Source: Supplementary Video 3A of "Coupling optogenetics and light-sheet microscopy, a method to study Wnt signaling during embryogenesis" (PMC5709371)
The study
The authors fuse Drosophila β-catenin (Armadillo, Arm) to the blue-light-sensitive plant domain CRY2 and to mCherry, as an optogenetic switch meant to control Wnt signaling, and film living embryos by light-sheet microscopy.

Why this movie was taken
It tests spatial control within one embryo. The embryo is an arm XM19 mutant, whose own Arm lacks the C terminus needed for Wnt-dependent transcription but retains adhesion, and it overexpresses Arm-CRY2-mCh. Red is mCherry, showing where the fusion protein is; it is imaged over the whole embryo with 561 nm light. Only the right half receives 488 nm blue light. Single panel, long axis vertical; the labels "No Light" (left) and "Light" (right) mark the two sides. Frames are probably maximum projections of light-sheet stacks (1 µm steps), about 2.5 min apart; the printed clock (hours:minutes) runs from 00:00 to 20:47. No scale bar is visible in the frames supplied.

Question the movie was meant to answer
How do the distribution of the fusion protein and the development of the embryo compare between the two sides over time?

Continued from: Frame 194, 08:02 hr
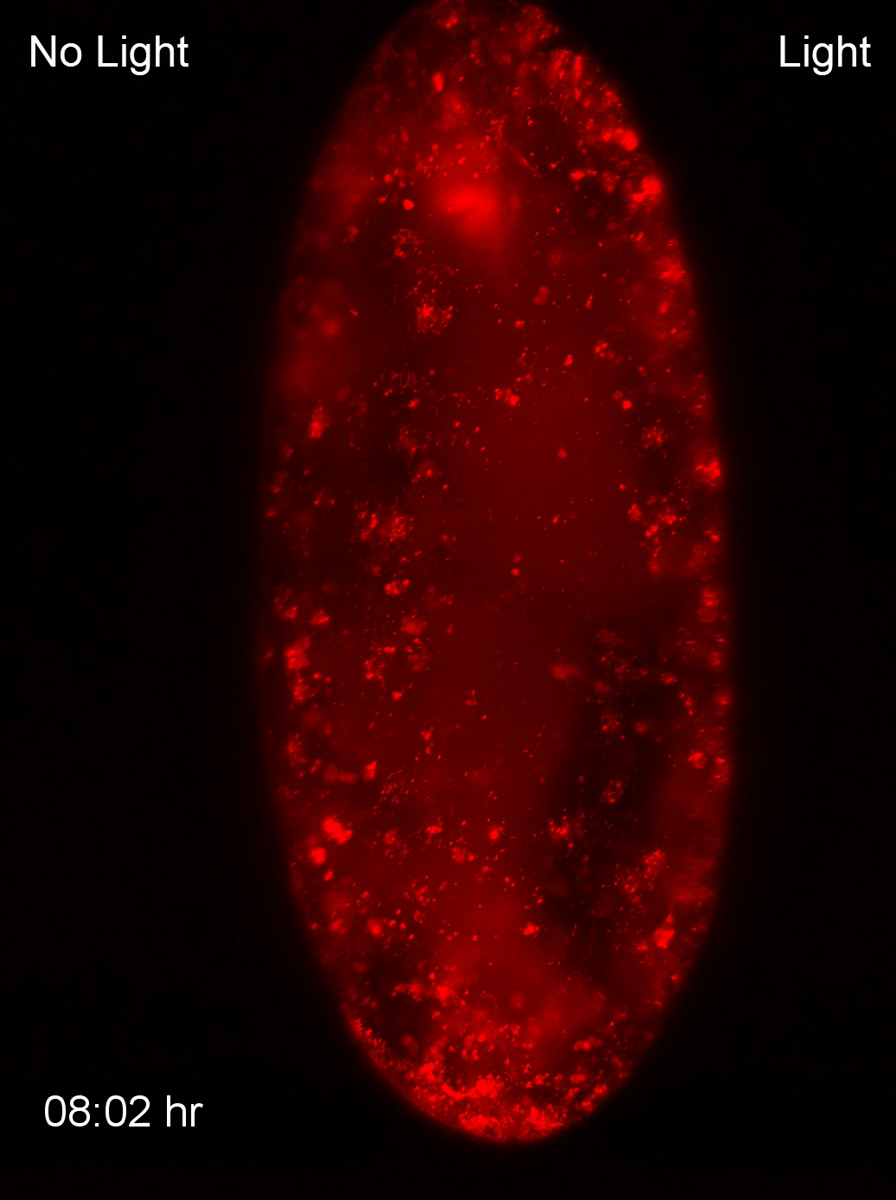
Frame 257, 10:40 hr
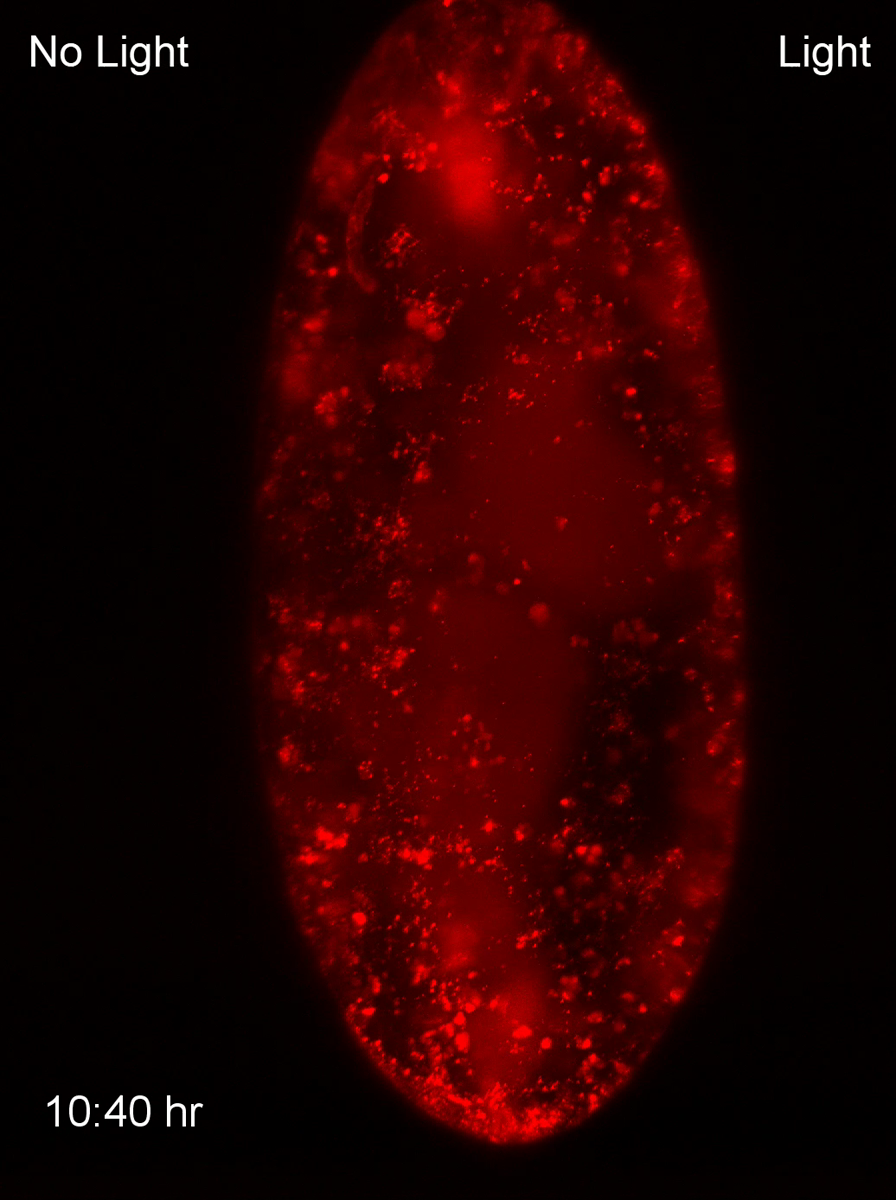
The embryo has largely stopped moving its epidermis and is now shaping internal organs. Large Arm-CRY2-mCh patches in both halves hold nearly fixed positions, so the earlier headward stretch has ended. Underneath, presumed midgut yolk divides into lobes: an indentation beside the lit flank at mid-trunk sharpens by about 09:20, and smaller masses separate toward the tail. This refines my "central column" into a gut that is probably constricting into chambers. In other work the middle constriction forms first and needs Wingless signaling, with TCF acting in the gut muscle (PMC11977022), so Arm-CRY2-mCh may be providing function here, but the constriction's identity is unproven. One roughly cell-sized body at the gut's lit edge travels headward by some 35 µm between about 08:55 and 09:55, then parks, as a migratory cell might.

A curved, thin-walled structure emerges on the dark flank behind the head from about 08:30 and is clear by 09:47. It could be a salivary gland with Arm along its lumen.

Rounded bright bodies, roughly cell-sized or smaller, multiply in the posterior, including the lit-side gap. Loaded hemocytes or growing clusters are both possible. Similar bodies multiply in the study's unlit sibling embryo, so they need no blue light. The dark half now holds more puncta than the lit half.

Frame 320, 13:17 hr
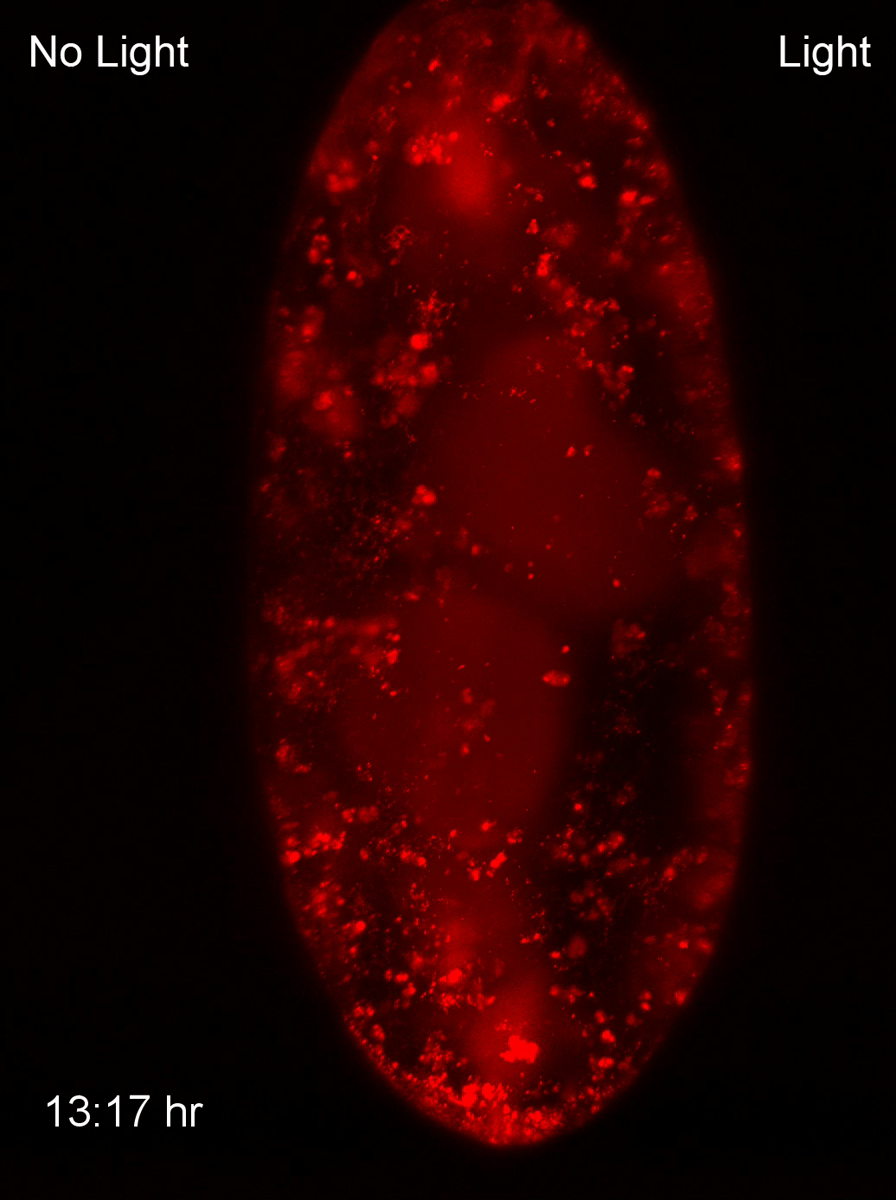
The embryo's midgut is probably still dividing into chambers. The mid-trunk indentation extends obliquely from the lit flank toward the dark side, mostly by 12:00, leaving a dark seam between two large presumed yolk lobes. This strengthens the constriction reading. If it is the Wingless-dependent middle one, enough Arm signaling may remain to form it, but the frames cannot separate Arm-CRY2-mCh activity from residual Arm function. Progress is slow: in the study's unlit sibling embryo, filmed from a similar stage, the gut is already a looped tube by about 10:30 to 12:20.

Fluorescent material becomes coarser in both halves: fine puncta thin out while larger bodies stand out. Puncta may merge, or hemocytes may engulf them as they clear debris. The roughly cell-sized body at the gut's lit edge reverses, sliding about 30 µm tailward between 11:05 and 11:25, then parks and flattens. This back-and-forth path resembles a pausing migratory cell, though gut-muscle contraction could also carry it. From 12:00, bodies near the tail gather into one bright aggregate.

The possible salivary gland fades after 11:32, perhaps moving out of focus. Most large surface patches stay put, and coarsening shows no clear light dependence.

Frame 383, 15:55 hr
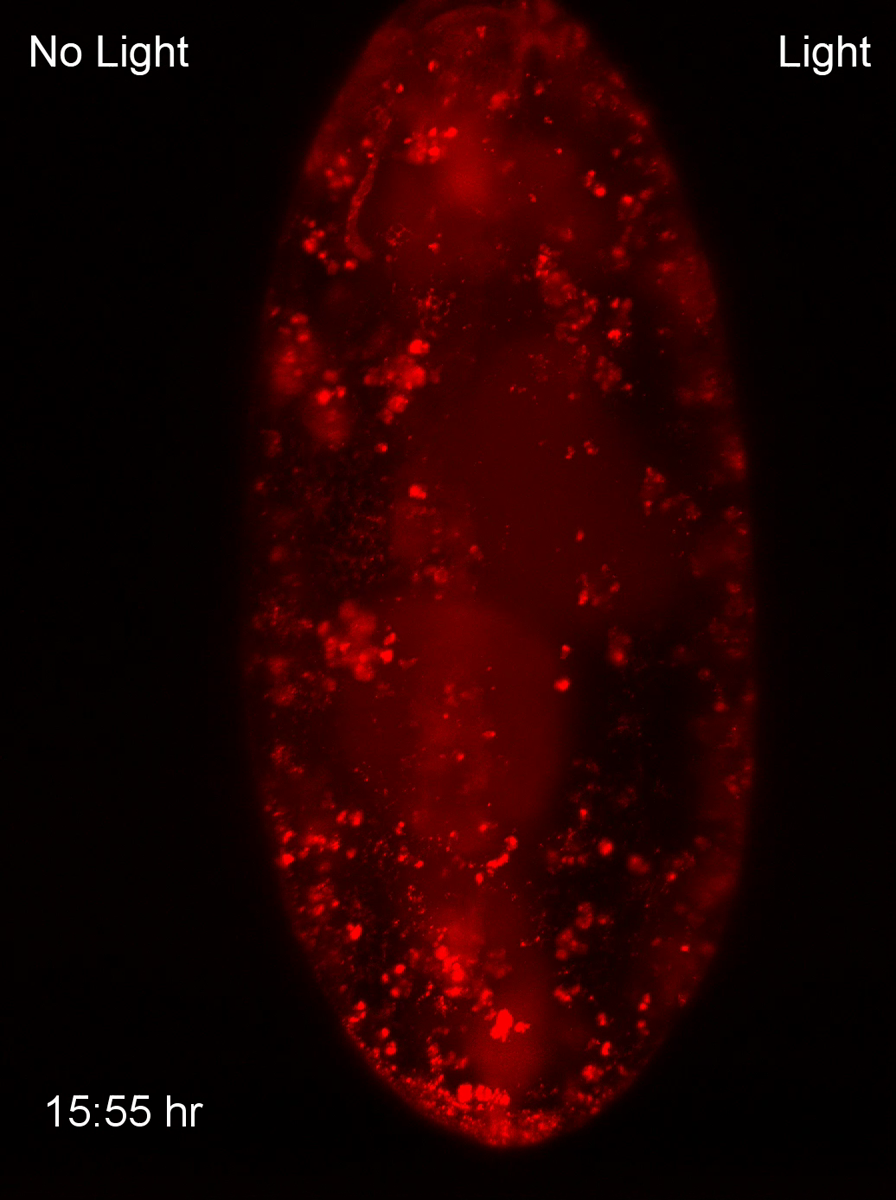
The embryo's midgut is changing slowly. The forward presumed yolk lobe dims steadily from about 14:00, by roughly a quarter, and its seam with the rear lobe blurs as a small hazy mass appears beside it on the dark side. The rear lobe stays bright, so bleaching alone is unlikely; yolk may be moving or being consumed, or the lobe sinking. The gut has not narrowed or coiled, whereas the study's unlit sibling had a coiled gut by 13:00 on a similar clock. This lag strengthens the case for slow development or arrest, from incomplete Wnt rescue or the imaging itself.

On the dark flank behind the head, a narrow tube with beaded mCherry walls appears by 14:35 and sharpens by 15:02. This supports a salivary gland moving back into focus, with Arm-CRY2-mCh perhaps at its junctions, although a tracheal tube is possible. No equally clear partner shows on the lit side, but it could lie deeper.

At mid-trunk on the dark side, rows of bodies gather into a grape-like cluster by 14:35, then hold. Hemocyte gathering or tissue contraction could cause this; direct illumination is not needed. Large patches stay put in both halves, but puncta fall by about a sixth on the lit half while the dark half barely changes.

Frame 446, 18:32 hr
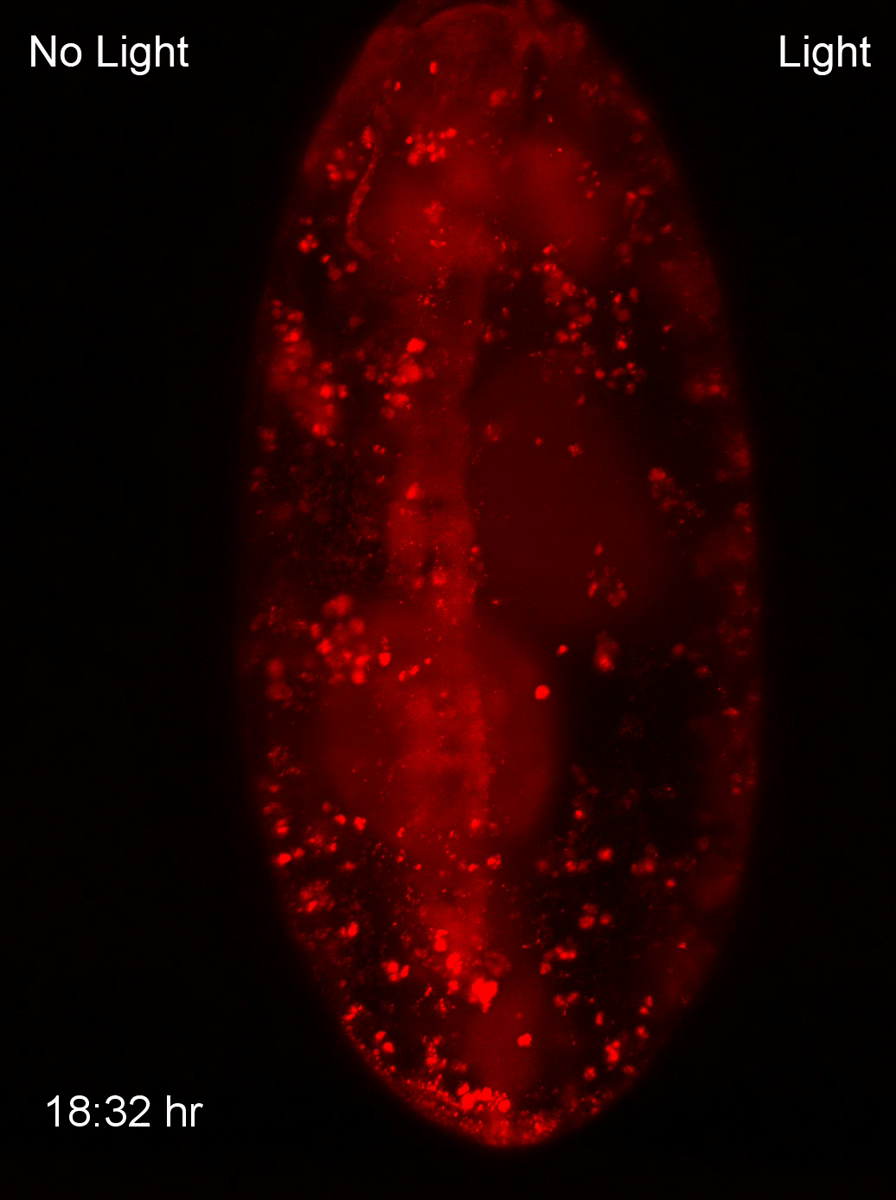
The embryo's central nervous system is becoming visible. A band emerges along mid-trunk from about 16:45, is continuous from behind the head to near the tail by 17:40, and shows two rails with faint cross-bars toward the tail by 18:05. This resembles the ventral nerve cord, with longitudinal axon tracts joined by commissures. The study's Arm-EGFP control embryo shows the same ladder on its ventral face, which makes the cord much likelier than a dorsal vessel. Paired hazy lobes at its head end could be brain. Arm-CRY2-mCh may be accumulating in the cord, although the cord could instead be moving into focus. The rear presumed midgut lobe beneath it brightens over the same period, by about two fifths, so a general shift in focus or depth may contribute.

The small mass I placed beside the gut seam now looks like part of this band. A cord here would make this face roughly ventral, so the lit flank is probably more lateral than dorsal, at least now.

The band looks diffuse instead of strongly clustered and lies mostly on the dark side, so its appearance needs no direct illumination. Large patches in both halves barely move, while puncta on the lit half fall by another sixth and dark ones hold steady.

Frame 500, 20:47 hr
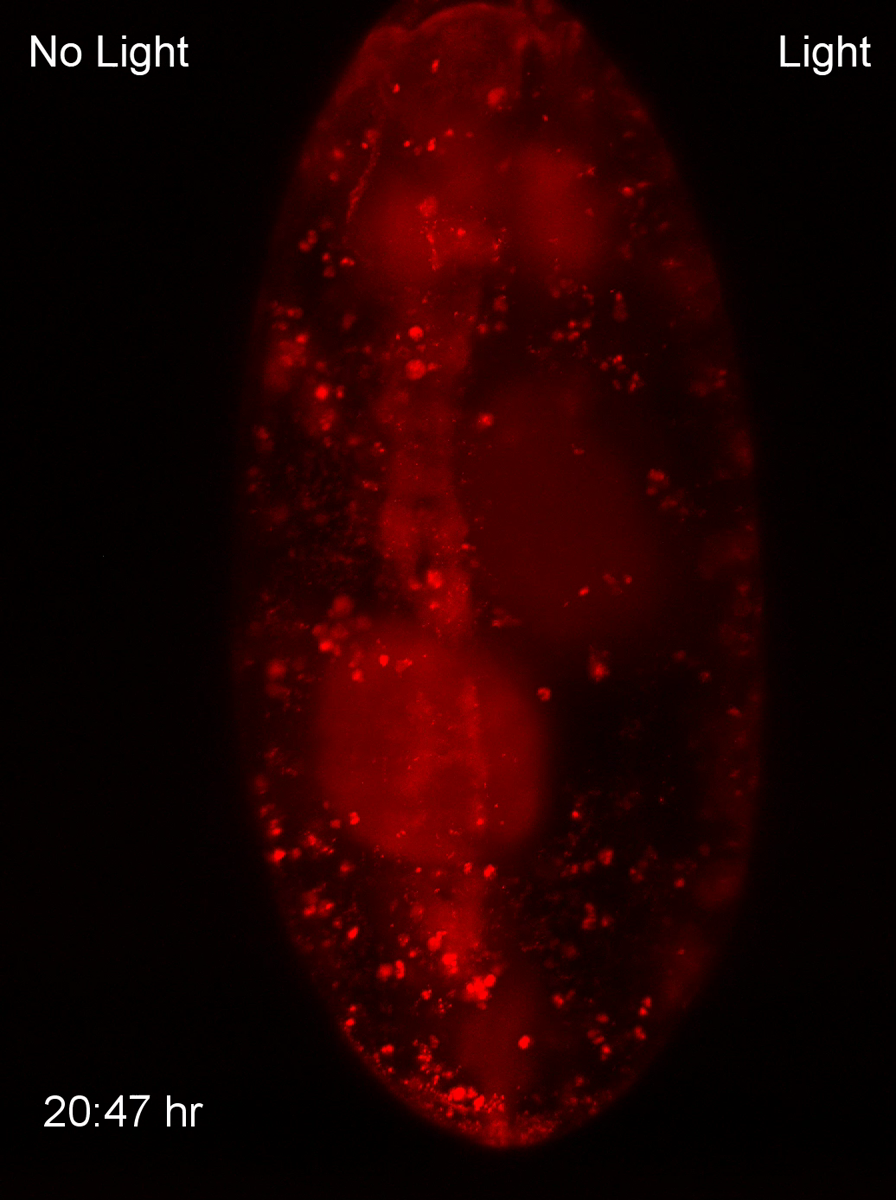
The embryo has nearly stopped developing, or is developing very slowly. The rear presumed midgut lobe rounds up and its outline sharpens as it goes on brightening gradually, with its lit edge drawing in after about 20:00, while the nerve-cord rails over it fade to one thin line. Yolk may be compacting or the lobe rising into focus. Still, no gut coiling, muscle twitching or hatching is visible about 18 hours after apparent germ-band retraction. The study's unlit sibling, which began at a similar stage, coiled its gut, moved vigorously and left the field by about 19:10, presumably by hatching. This suggests arrest, perhaps from disturbed Arm function. Light damage stays possible: the Arm-EGFP control is also still and unhatched when its movie ends at 16:35.

Clustered fluorescence declines in both halves: patches behind the head, the grape-like cluster and the body at the gut's edge dim and shrink. The loss is greater on the lit half, where bright puncta fall by nearly 40% against about a fifth on the dark half. Clearance, reduced synthesis or extra bleaching by blue light could contribute.

Overall, Arm-CRY2-mCh was denser on the lit flank early, but clusters formed and persisted in both halves, and the dark half held more of them late. Morphogenesis also proceeded on both sides, so this movie alone does not establish light-restricted control of Wnt function.

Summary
Arm joins E-cadherin to actin at junctions and, when Wingless protects it from degradation, activates targets with TCF. In this embryo XM19 Arm can supply adhesion, so full Wnt transcription should depend on Arm-CRY2-mCh. Blue light should oligomerise CRY2 and alter that function.

At 00:00 the fusion was sparse, with more patches already on the lit side. By 00:45–01:55 puncta densely filled the lit flank, while tissue on both sides moved as in germ-band retraction, which appeared to end by about 02:40. The body rolled slightly toward the lit flank around 03:55. From 02:40 to about 08:00 the epidermis stretched headward and the head was reshaped, probably as part of involution. Puncta increased on the dark side, matched the lit side by 06:27 and then outnumbered it. From 08:30 presumed midgut yolk divided into lobes, and from 16:45 a ventral nerve cord very probably appeared. By 20:47 clustered signal had coarsened and declined, faster on the lit side. No gut coiling, twitching or hatching was seen, although the study's unlit sibling did the first two and left the field by about 19:10. Slow or arrested development is likely.

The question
The movie answers partly. For distribution, the lit half holds about three times as many Arm-CRY2-mCh puncta as the dark half at 01:10 and 1.6 times at 03:55, as light-driven clustering predicts. However, the excess precedes filming (00:00), the halves differ in tissue and perhaps focus, and cells cross the light boundary. The contrast is gone by 06:27 and reversed afterwards: by 20:47 the dark half holds nearly twice as many.

For development, both halves move through retraction and headward stretching without an obvious lit-side defect. The study's caption reports defects on the lit side, but segment pattern and target-gene activity are not visible, and the later organs span the midline. The late arrest concerns the whole embryo, so the movie cannot show whether Wnt signaling differed between sides.

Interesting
First, clusters persist without direct illumination, including dark-side patches present from 00:00. In the study's on-off movie this fusion's clusters halve in about 15 minutes of darkness, so old clusters cannot simply linger for hours. Scattered blue light, light-independent assembly or vesicular Arm could explain them. I am confident they persist, but not why. Measure the 488 nm spread across the boundary, and film a light-insensitive CRY2 fusion.

Second, presumed yolk divides into lobes from about 08:30 to 13:17 but then does not coil, while the unlit sibling's gut is a looped tube by about 10:30. If this is the middle midgut constriction, which needs Wingless signaling (PMC11977022), some Arm function remains. My confidence is moderate for gut division and low for which constriction. Mark visceral muscle and midgut targets such as labial, and compare fully lit, dark and unrescued XM19 embryos.

Third, fine puncta give way to rounded, roughly cell-sized bodies, and a few single bodies move independently (05:05–08:02; one travels headward at 08:55–09:55 and back at 11:05–11:25). Such bodies also multiply in the unlit sibling. Hemocytes may be engulfing fluorescent debris, perhaps from dying cells, though clusters could simply merge. My confidence is low to moderate. Add a hemocyte reporter (srp or Pxn), a lysosomal marker and a caspase sensor.

